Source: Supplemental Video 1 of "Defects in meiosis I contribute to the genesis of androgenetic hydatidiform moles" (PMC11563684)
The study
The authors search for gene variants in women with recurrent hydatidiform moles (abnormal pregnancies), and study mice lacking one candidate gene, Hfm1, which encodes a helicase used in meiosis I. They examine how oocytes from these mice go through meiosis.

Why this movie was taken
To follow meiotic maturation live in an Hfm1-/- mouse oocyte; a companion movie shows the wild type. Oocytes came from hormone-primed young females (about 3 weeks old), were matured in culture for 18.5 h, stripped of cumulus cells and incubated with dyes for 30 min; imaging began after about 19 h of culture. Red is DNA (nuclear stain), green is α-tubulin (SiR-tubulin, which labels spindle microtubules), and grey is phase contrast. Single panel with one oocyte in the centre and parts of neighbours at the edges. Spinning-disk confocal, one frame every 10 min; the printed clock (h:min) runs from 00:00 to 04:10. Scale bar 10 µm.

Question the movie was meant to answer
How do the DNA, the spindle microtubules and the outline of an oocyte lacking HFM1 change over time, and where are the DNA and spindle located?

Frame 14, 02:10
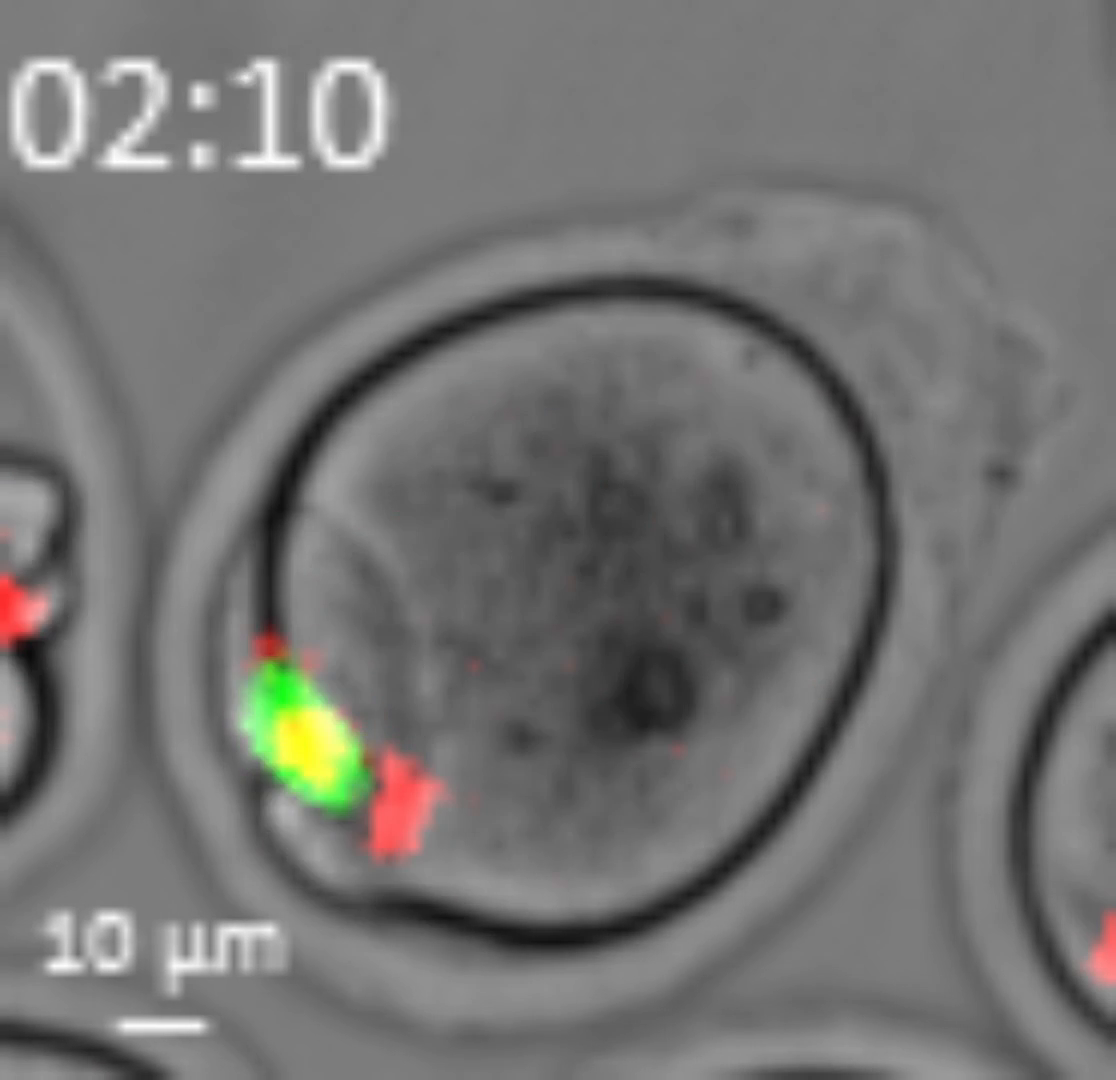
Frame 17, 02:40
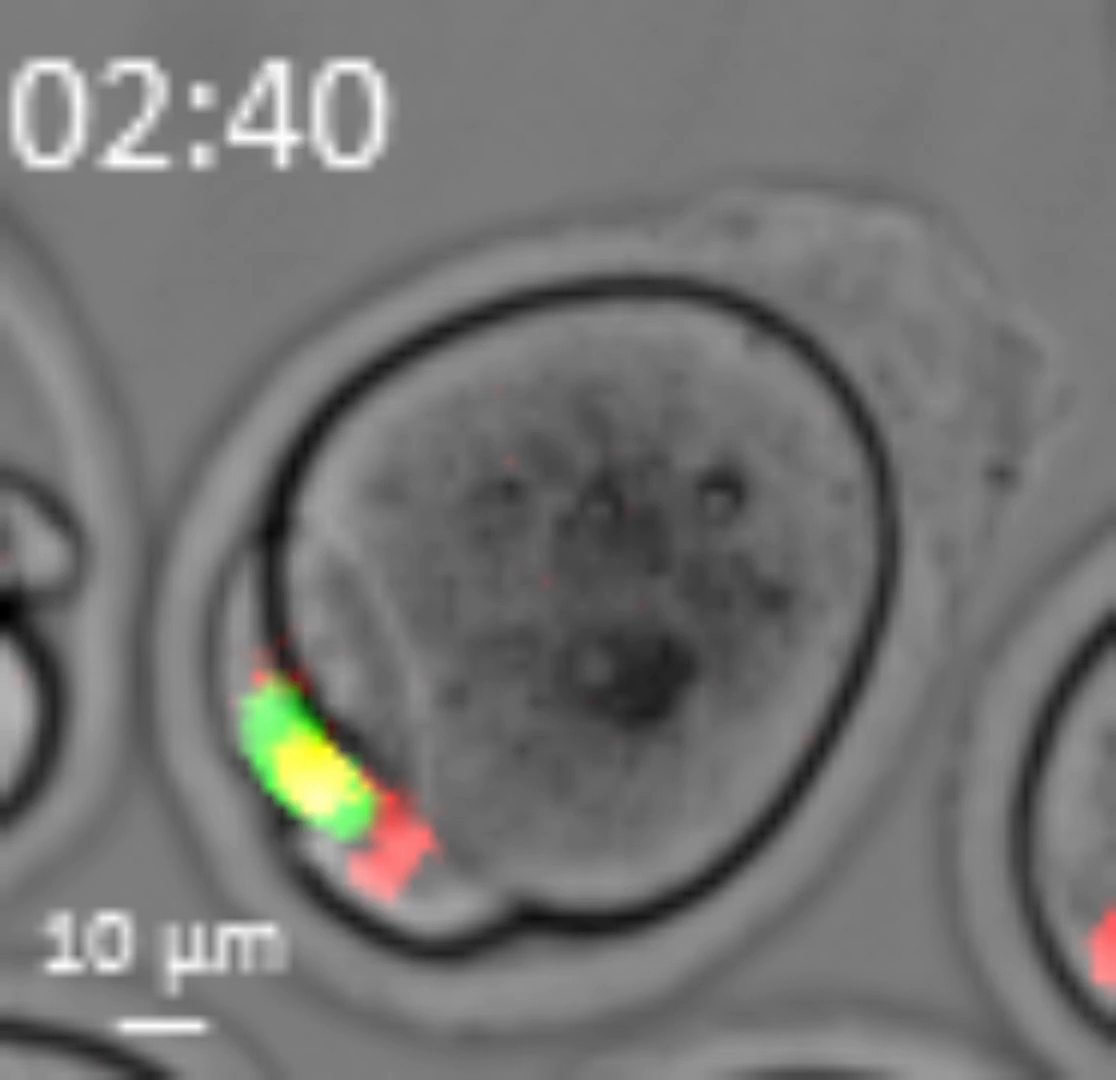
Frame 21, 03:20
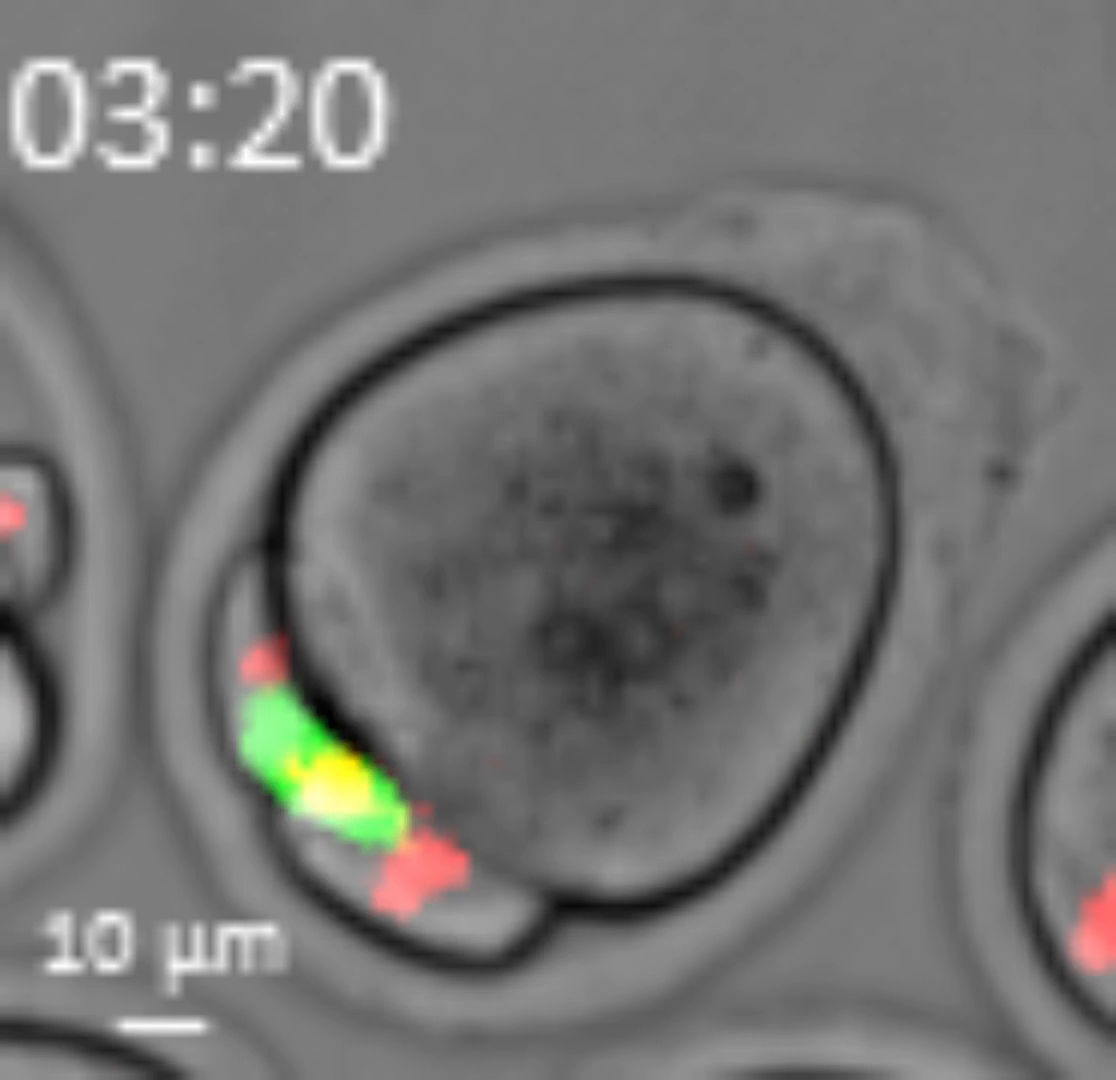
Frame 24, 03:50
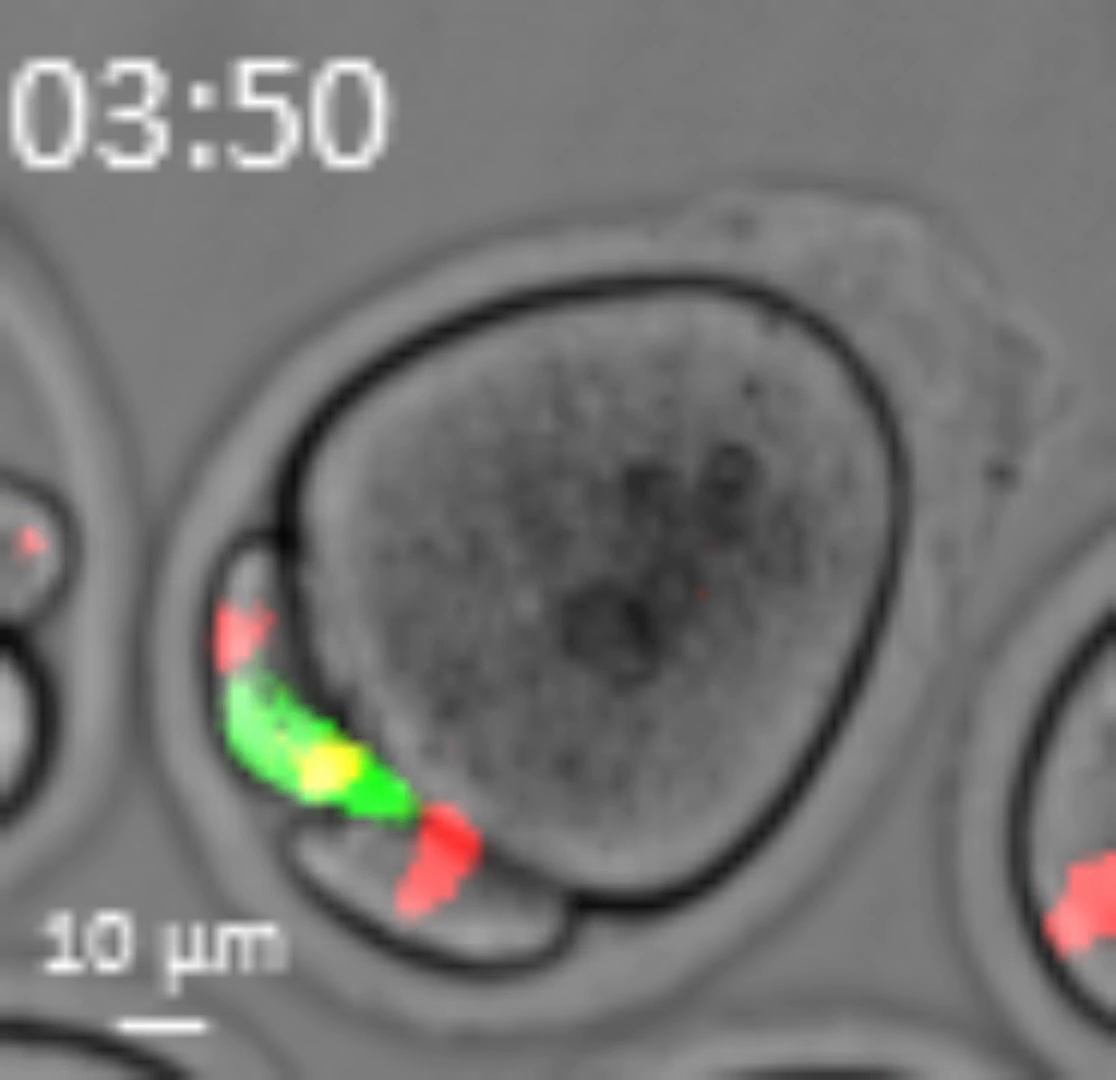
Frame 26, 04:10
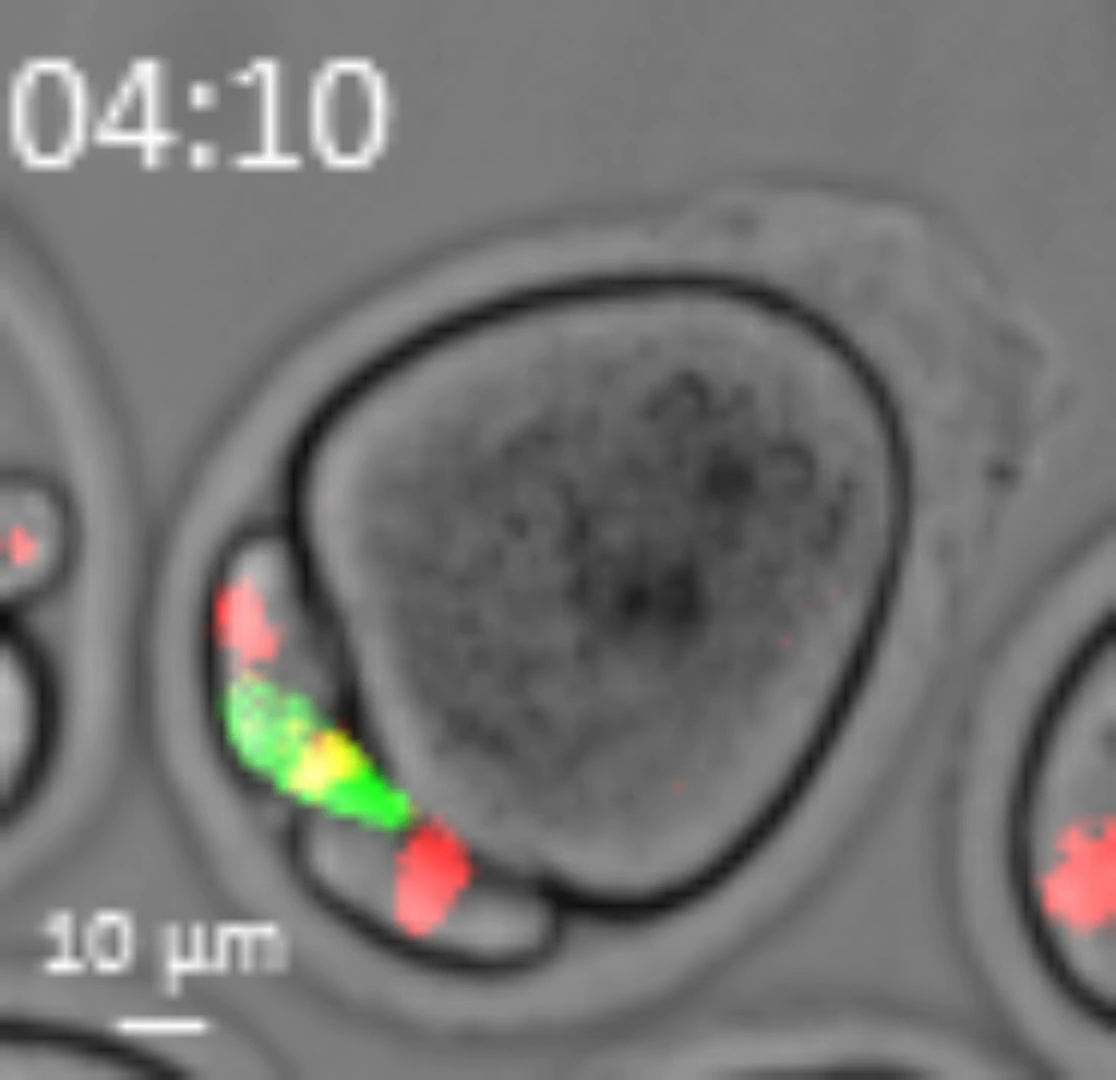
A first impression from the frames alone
The expelled region may be carrying out its own division, with a second furrow across one spindle end. Seen: a dent beside the spindle at 03:20 becomes a gap by 03:30 and separates two lobes. The spindle narrows to a tip at this gap. The largest DNA mass overlies one lobe, while the middle and far DNA lie with the other. Established: an anaphase spindle can position a furrow, and chromatin can drive local cortical protrusion. Inference: one boundary may cut the whole spindle off from the egg while a second tries to separate the chromosome sets from each other, so meiosis I would be displaced into the outgrowth. The second boundary is not at the spindle middle but between the middle DNA and the largest mass, so the DNA would be shared unequally. Overlapping lobes or fragmentation remain alternatives.

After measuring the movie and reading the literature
Extruded spindle lies across two polar body lobes
In the one filmed egg lacking Hfm1, the whole division spindle ends up at the egg surface lying between two surface lobes, probably because both chromosome sets push out a polar body, an outcome the authors already describe and show in fixed eggs.

What cannot be tested comes first: nothing here labels membrane or myosin, and a x10, NA 0.30 objective with one phase plane cannot separate a furrow from two lobes overlapping in depth. There is one mutant movie, so n = 1.

An oocyte in meiosis I normally turns its spindle end-on to the surface, pushes out one chromosome set and cuts across the spindle middle. In this oocyte without HFM1 the spindle comes to lie along the surface and all the labelled DNA ends up in the outgrowth. The first reader noted that the outgrowth becomes two lobes and proposed a second division near one spindle end.

The two lobes are real. From 03:30 the lower lobe has a sharp, closed corner, the spindle ends at its inner edge, and the largest DNA mass lies over it. The end DNA masses part from 27.5 to 40 um. The same kind of profile finds no cleft in the wild-type polar body, and that egg keeps an MII spindle.

Three things go against the account as given. The cleft is measurable from about 02:50 and the lower bulge from about 01:40, so 03:20 is not the start. The cleft begins near the spindle middle, at 0.4-0.5 of the line between end DNA masses, and only later reaches 0.64-0.74 beside the spindle, so it is oblique. And the spindle tip thins only gently, about 7 to 5.5 um, with no step when the lobe closes and no waist at the spindle middle; my earlier larger figure was a measuring error. Unequal sharing cannot be judged from clipped, projected colour.

The best reading, at about 60%, is that both chromosome sets, held near the membrane by a parallel spindle, each raise a protrusion and a furrow falls between them. The protrusions and their position are seen; the furrow is inferred, mainly from the paper's fixed examples.

The paper already contains this outcome. It says actin caps engulf both chromosome sets and that two or more polar bodies holding all chromosomes are frequent. Its fixed telophase I oocyte shows actin crossing the spindle middle between two lobes, more clearly than the movie, and an MII example shows two adjoining bodies. Figure 8 merely stops at 03:20. Work on normal meiosis II describes two protrusions and a central furrow before the spindle rotates. What remains is the live timing in one oocyte and an unproven hint of an off-centre cut. Interest is low.

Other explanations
(a) Two protrusions that bulge and overlap in depth with no furrow across the spindle: 28%. For: seam runs along the spindle flank, lower bulge from about 01:40, arc-shaped outline over the egg in f8-23 shows part of the outgrowth is out of plane, no mid-spindle constriction. Against: the closed lobe corner at 03:30 and the fixed examples. (b) One polar body folding or fragmenting late: 10%. For: first polar bodies often fragment (general knowledge). Against: the split accompanies spindle elongation, and each lobe goes with one end DNA mass. (c) The reader's form, a furrow truly misplaced toward one spindle end: a minority version of the main reading, about 8% overall. For: cleft at 0.64-0.74 near the spindle in f24-26. Against: 0.38-0.50 in f18-22. (d) Display artefact: 2%; the cleft is in the phase image and stays through f26.

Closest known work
Nearest: PMC11563684 itself (opened): same mutant, both chromosome sets capped, two or more polar bodies; left over as new is only the live timing in one oocyte. The authors' earlier Mei1-/- paper, cited there as the same endpoint, was not found by search and not read. Nearest outside it: PMC8448345 (opened passages): wild-type MII, two F-actin protrusions and a RhoA furrow at the central spindle; same geometry, but one protrusion retracts as the spindle rotates. PMC3179692 (opened passages): MII midzone gives a unilateral, then bilateral furrow at the shoulder of the cap; same mechanism, normal outcome. PMC7162913 (opened passages): low-dose nocodazole sends all chromosomes into PB2; same empty egg, unsegregated chromosomes. PMC7327073 (opened passages): oocyte Hfm1 cKO, fewer polar bodies and lost actin cap; no two-lobe extrusion in the passages read.

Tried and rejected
Tip narrowing from 6 to 1.3 um: withdrawn, because it was measured at a fixed point the spindle end had left; replaced by a check. Angular outer-edge trace and normal-direction edge trace: the threshold jumped to the zona and egg edge; replaced by profiles parallel to the spindle. Wild-type profiles in f9 and f11 were not used as the control because c.f. a check the segmented region there includes the egg edge or lies partly over it. DNA content per mass: not attempted, red is display-clipped. The left-edge neighbour shows two stacked rounded bodies, one with DNA, but is cut by the frame and the lower one may be its egg, so it is not counted.

